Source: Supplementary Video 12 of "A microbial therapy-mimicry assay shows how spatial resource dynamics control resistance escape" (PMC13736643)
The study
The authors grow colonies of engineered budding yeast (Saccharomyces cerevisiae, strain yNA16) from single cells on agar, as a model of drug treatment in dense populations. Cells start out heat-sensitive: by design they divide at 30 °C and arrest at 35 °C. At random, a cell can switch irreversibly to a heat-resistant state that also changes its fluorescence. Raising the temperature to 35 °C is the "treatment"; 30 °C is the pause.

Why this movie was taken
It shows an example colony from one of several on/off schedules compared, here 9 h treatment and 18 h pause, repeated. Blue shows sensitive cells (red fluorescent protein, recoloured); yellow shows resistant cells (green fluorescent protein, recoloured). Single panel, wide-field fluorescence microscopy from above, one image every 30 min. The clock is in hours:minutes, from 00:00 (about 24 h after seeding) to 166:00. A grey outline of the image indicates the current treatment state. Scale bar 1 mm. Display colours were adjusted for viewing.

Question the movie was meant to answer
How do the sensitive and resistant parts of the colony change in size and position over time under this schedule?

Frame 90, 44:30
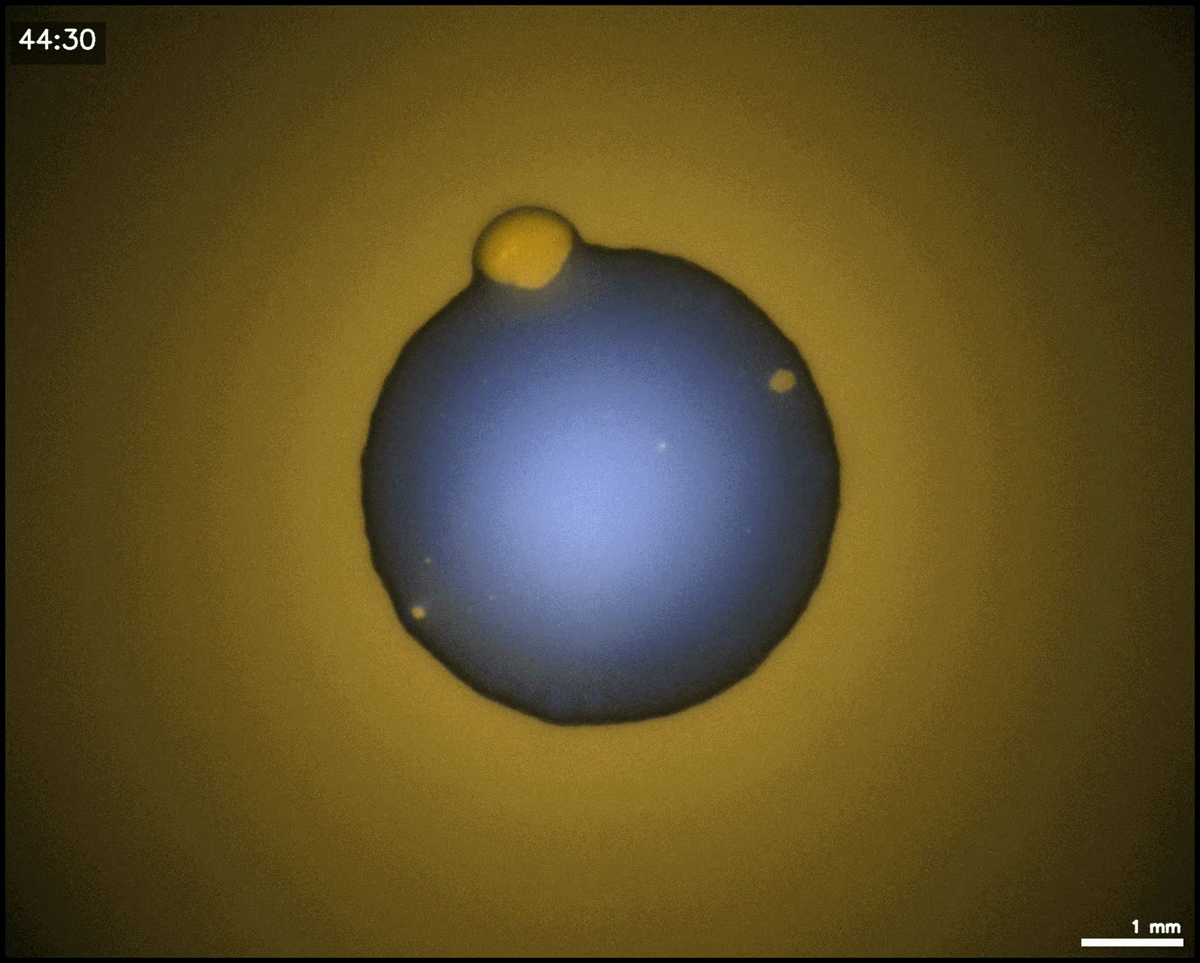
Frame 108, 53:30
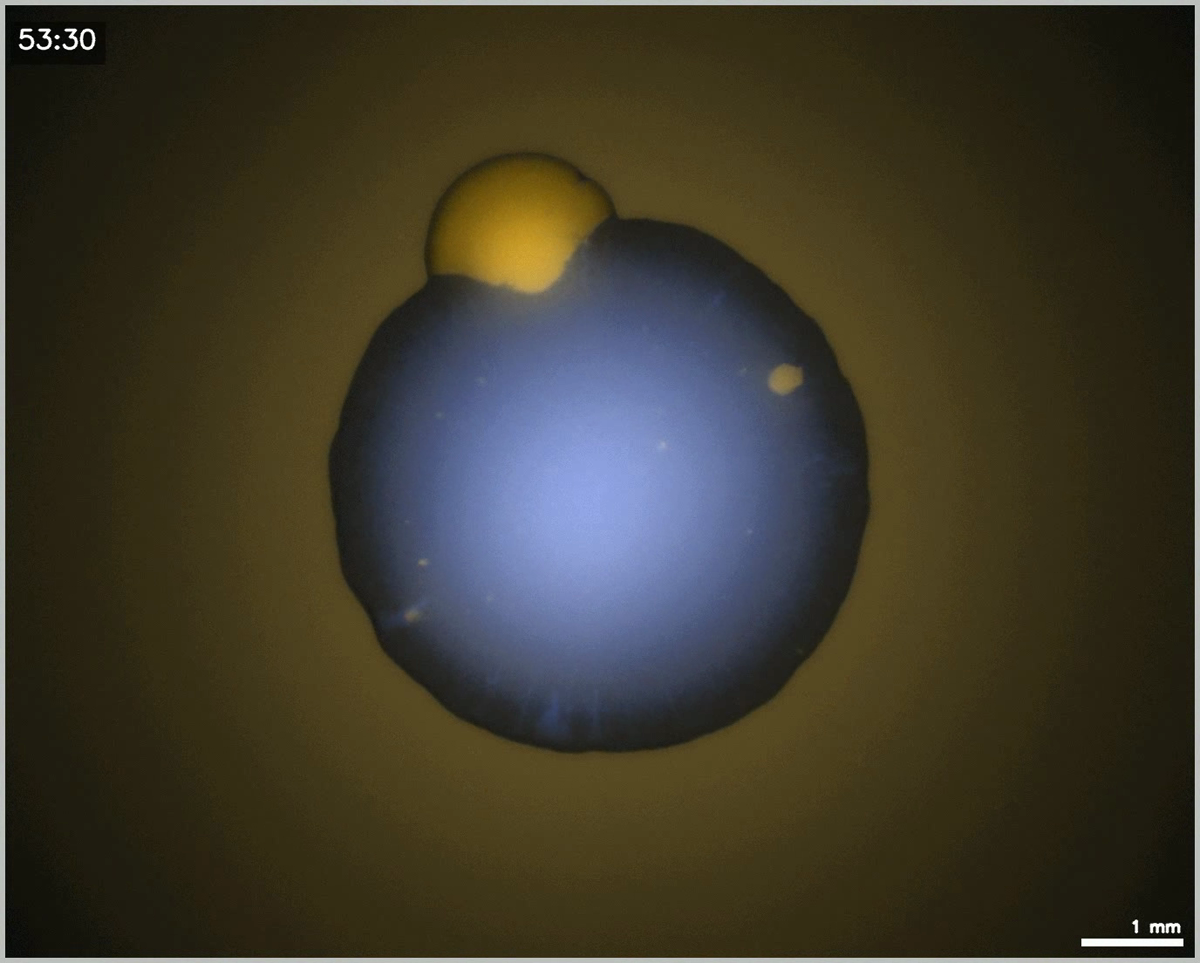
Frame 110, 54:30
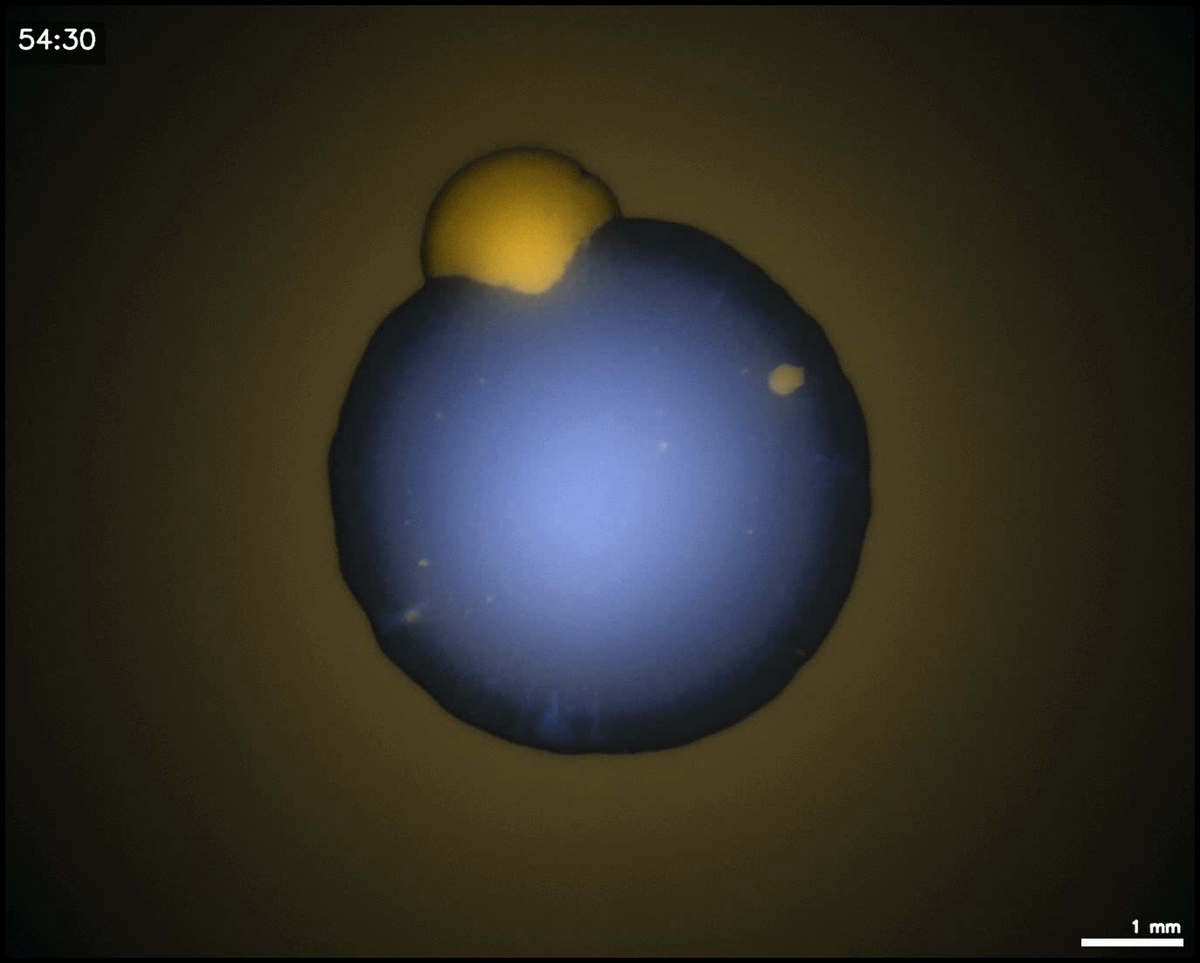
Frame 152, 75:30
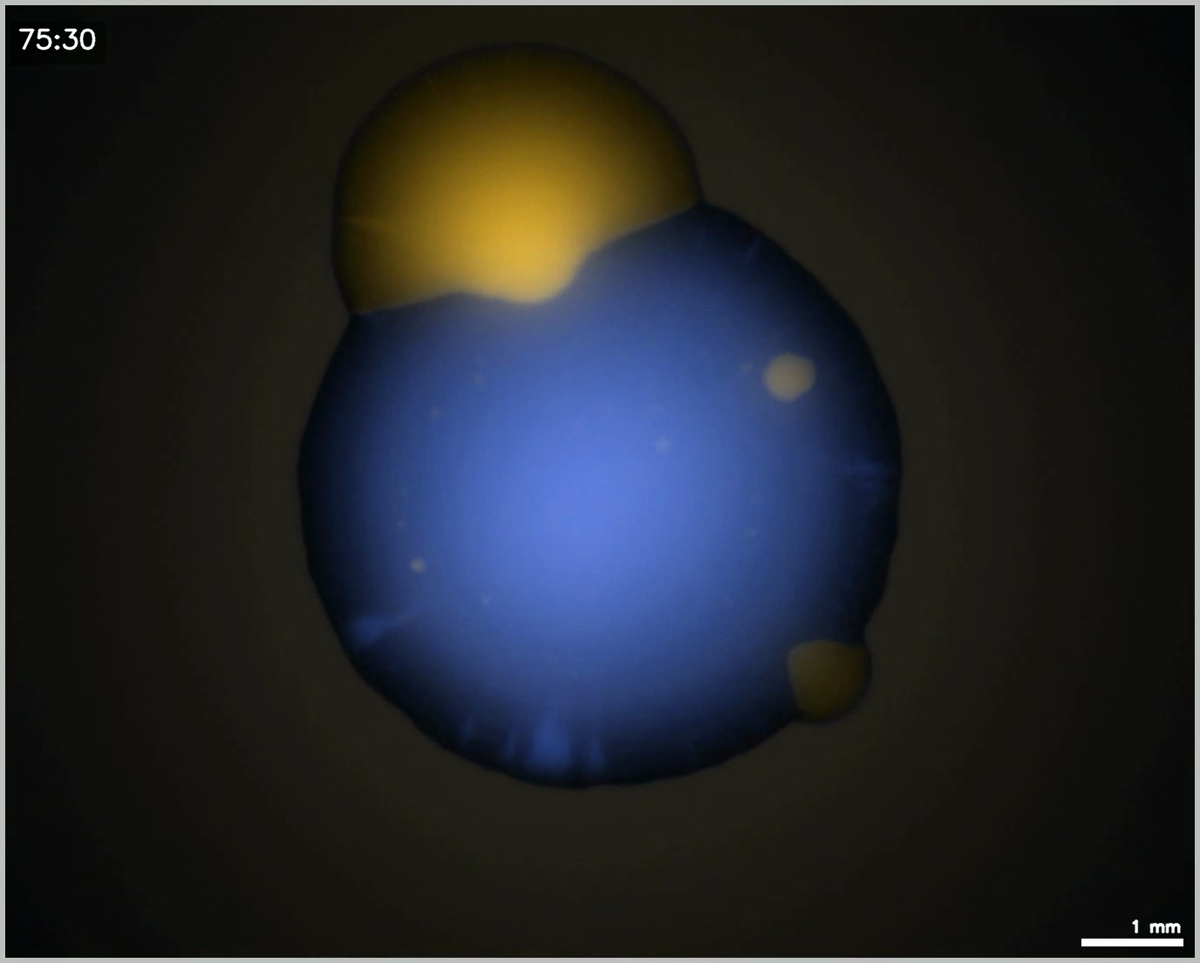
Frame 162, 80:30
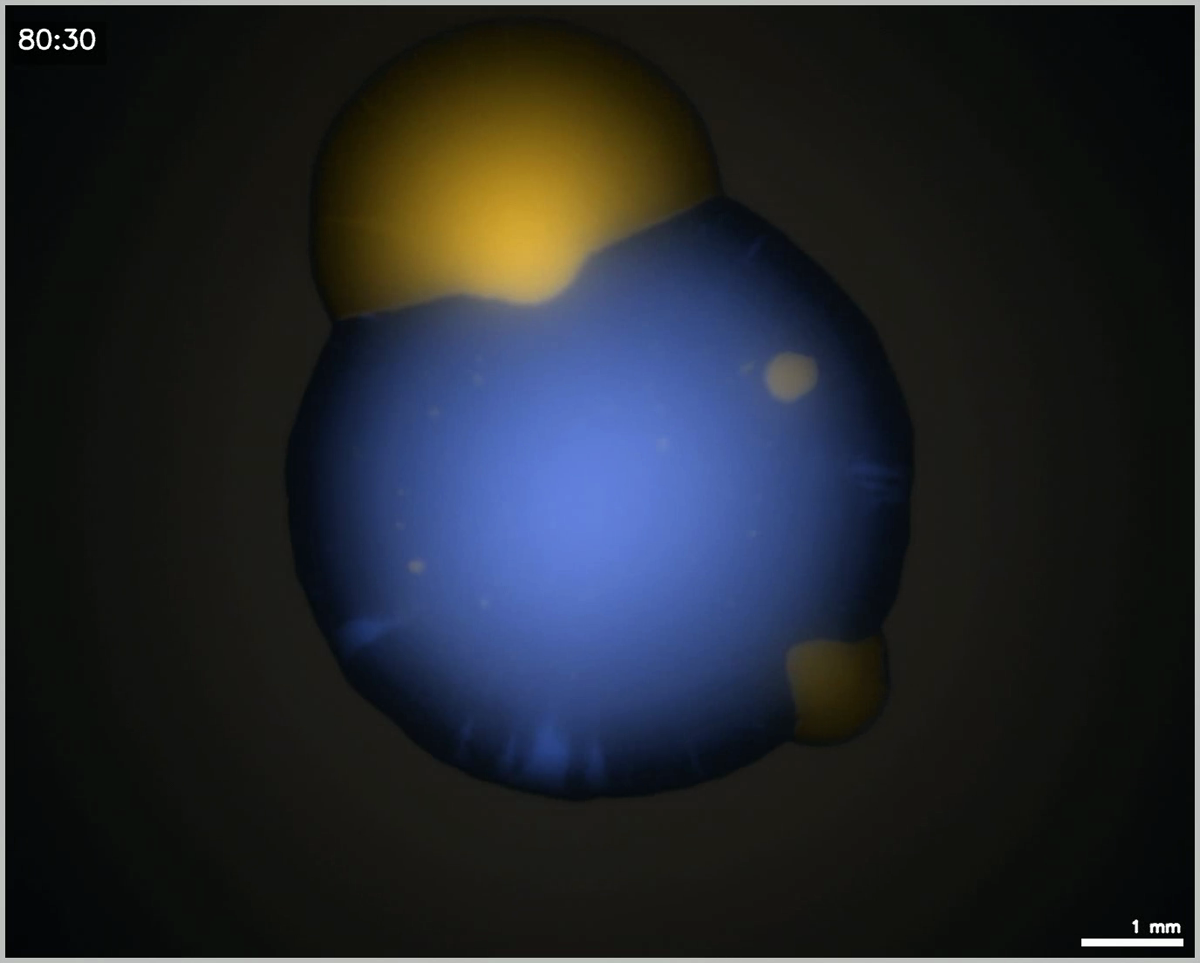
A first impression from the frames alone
The sensitive stall falls mainly in the pause, and recovery never gets faster over repeated cycles. By the notes' measurements, the edge keeps moving for hours into each 9 h heat, stalls after heat ends, and picks up about 14, 11, 14.5 and 11 h into the first four pauses. In the fifth no clear pick-up was seen by 15 h. Heat therefore acts with a delay and a long memory, so nominal treatment and actual growth suppression are out of phase. The background only says that cells arrest at 35 °C. The recovery time could reflect repair or resynthesis in each cell. It could instead be the time a few surviving cells need to rebuild a front. These alternatives imply different optimal pause lengths.

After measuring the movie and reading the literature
Heat stalls colony mainly after heating ends
In this one colony the heat-sensitive yeast edge advanced faster during heating than during the following pause in all five complete cycles, because heat acts late and its effect lasts about half a day; the source paper already measures these delays and builds them into its model.

The question is whether heat slows the sensitive part of the colony when it is applied, or mostly afterwards. In this one colony it is mostly afterwards. I tracked the sensitive edge in directions free of resistant cells; the trace sits on the visible rim in kymographs. The edge keeps moving well for the first hours of heat, has lost half its modulation 6.5-9 h in, and stays slow through most of the pause. Mean speed in heat exceeds that in the next pause in 5 of 5 complete cycles, for example 49 against 10 um/h in the first. Half-recovery comes 15.5-16.5 h after heat ends in the first four pauses and about 18.5 h in the fifth, so the edge is fastest just after the next heat begins.

The first reader's alternating 14, 11, 14.5, 11 h pattern is not reproduced, and the fifth pause does recover, late and weakly. Whether recovery gets faster is undecided: half-rise moves about an hour earlier in three colonies, but the acceleration measure and the drift-corrected trace do not show this consistently. Later pauses look like slow advance, not a stall, in the raw trace; the corrected trace is lower in some. The peak speed after recovery clearly falls.

Delayed slowing and recovery repeat in 3 of 3 other heated movies and are absent in 1 of 1 untreated. A slow agar temperature is unlikely, since the agar surface was monitored, though I did not see the trace.

The cause is untested: no single cell was scored for division or survival. In the first pause all 80 tracked sectors here recover within one hour of each other, which favours most front cells being held and released together. But the edge also grows bumpier as it recovers in all three repeated schedules, and smoothing hides fine patchiness, so survivors rebuilding the front remain possible. The defect is at CDC26, and the authors describe the arrest as reversible.

The source paper already contains the finding. Its text names a substantial regrowth lag, Supplementary Fig. 1a plots radial velocity with fitted delays, these enter the model, and Supplementary Fig. 8e shows growth peaking around heat onset over repeated cycles. It also links these delays to useful schedules. Fig. 5, with this exact schedule, could not be viewed. What remains is a weak lead that the lag lengthens with heat duration: 14.5, 15.5, 16.5 and about 22 h after 4, 6.5, 9 and 14 h, from one colony each, with onset times hardly changing over the first three.

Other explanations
1. Surviving cells rebuild the front (about 25% for 9 h heat; more plausible after 14 h). FOR: bumpier edge on recovery in 3 of 3 repeated-schedule colonies; after 14 h recovery is later and spread (median 22.2 h, IQR 20.6-23.0) with a lumpy rim. AGAINST: coarse synchrony after 4-9 h heat; the 14 h spread includes resistant domes. Many scattered survivors are not excluded. Deciding test, not possible here: single-cell viability.
2. Agar temperature lags the outline by many hours (about 3%). FOR: the chamber, not the agar, is set. AGAINST: thermocouple on the agar surface; haze in 2 of 2 last-heat frames viewed, if condensation, implies cooling near the outline change. The temperature trace was not seen.
3. Tracking or display artefact (about 2%). AGAINST: visible in raw kymographs, in 4 of 4 heated movies, 0 of 1 untreated.
4. Nutrient depletion alone causes the stall (about 5%). AGAINST: no stall in the untreated colony; the edge re-accelerates in each of five cycles.

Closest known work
Nearest: PMC13736643 (source, opened): same delays, strain and kind of velocity curve, with fits to more colonies than I have. Left over: lag by cycle and by heat length, which I did not find tabulated, and the cellular cause, which neither it nor I test.
PMC12642563 (opened, passages only): yeast 'arresters' and 'recoverers' with variable lag after glucose-to-maltose shifts; same question of late versus failed restart, but nutrient shift and single cells, not heat arrest at a colony edge.
PMC1847674 (not opened, listing only): C. elegans Cdc26 rescue in yeast; relevant only to the gene.
PMC7680849 (not opened, abstract only): pulsed antibiotic on S. aureus biofilm; different organism and a killing drug.

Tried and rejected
Global phase-correlation drift correction: unreliable in this movie, since it follows growth; it leaves the timing similar but removes the apparent earlier half-rise and lowers some later floors. Minimum speed as stall marker: noisy in late cycles; replaced by half-rise bootstrapped over sectors, which gives within-colony error only. Edge roughness after the 14 h pulse: not decisive, resistant domes contribute. Earlier-recovery claim: kept only as measure-dependent, because the acceleration measure disagrees. Four literature searches found no closer study of colony-edge regrowth lag after repeated heat arrest; a limited search.

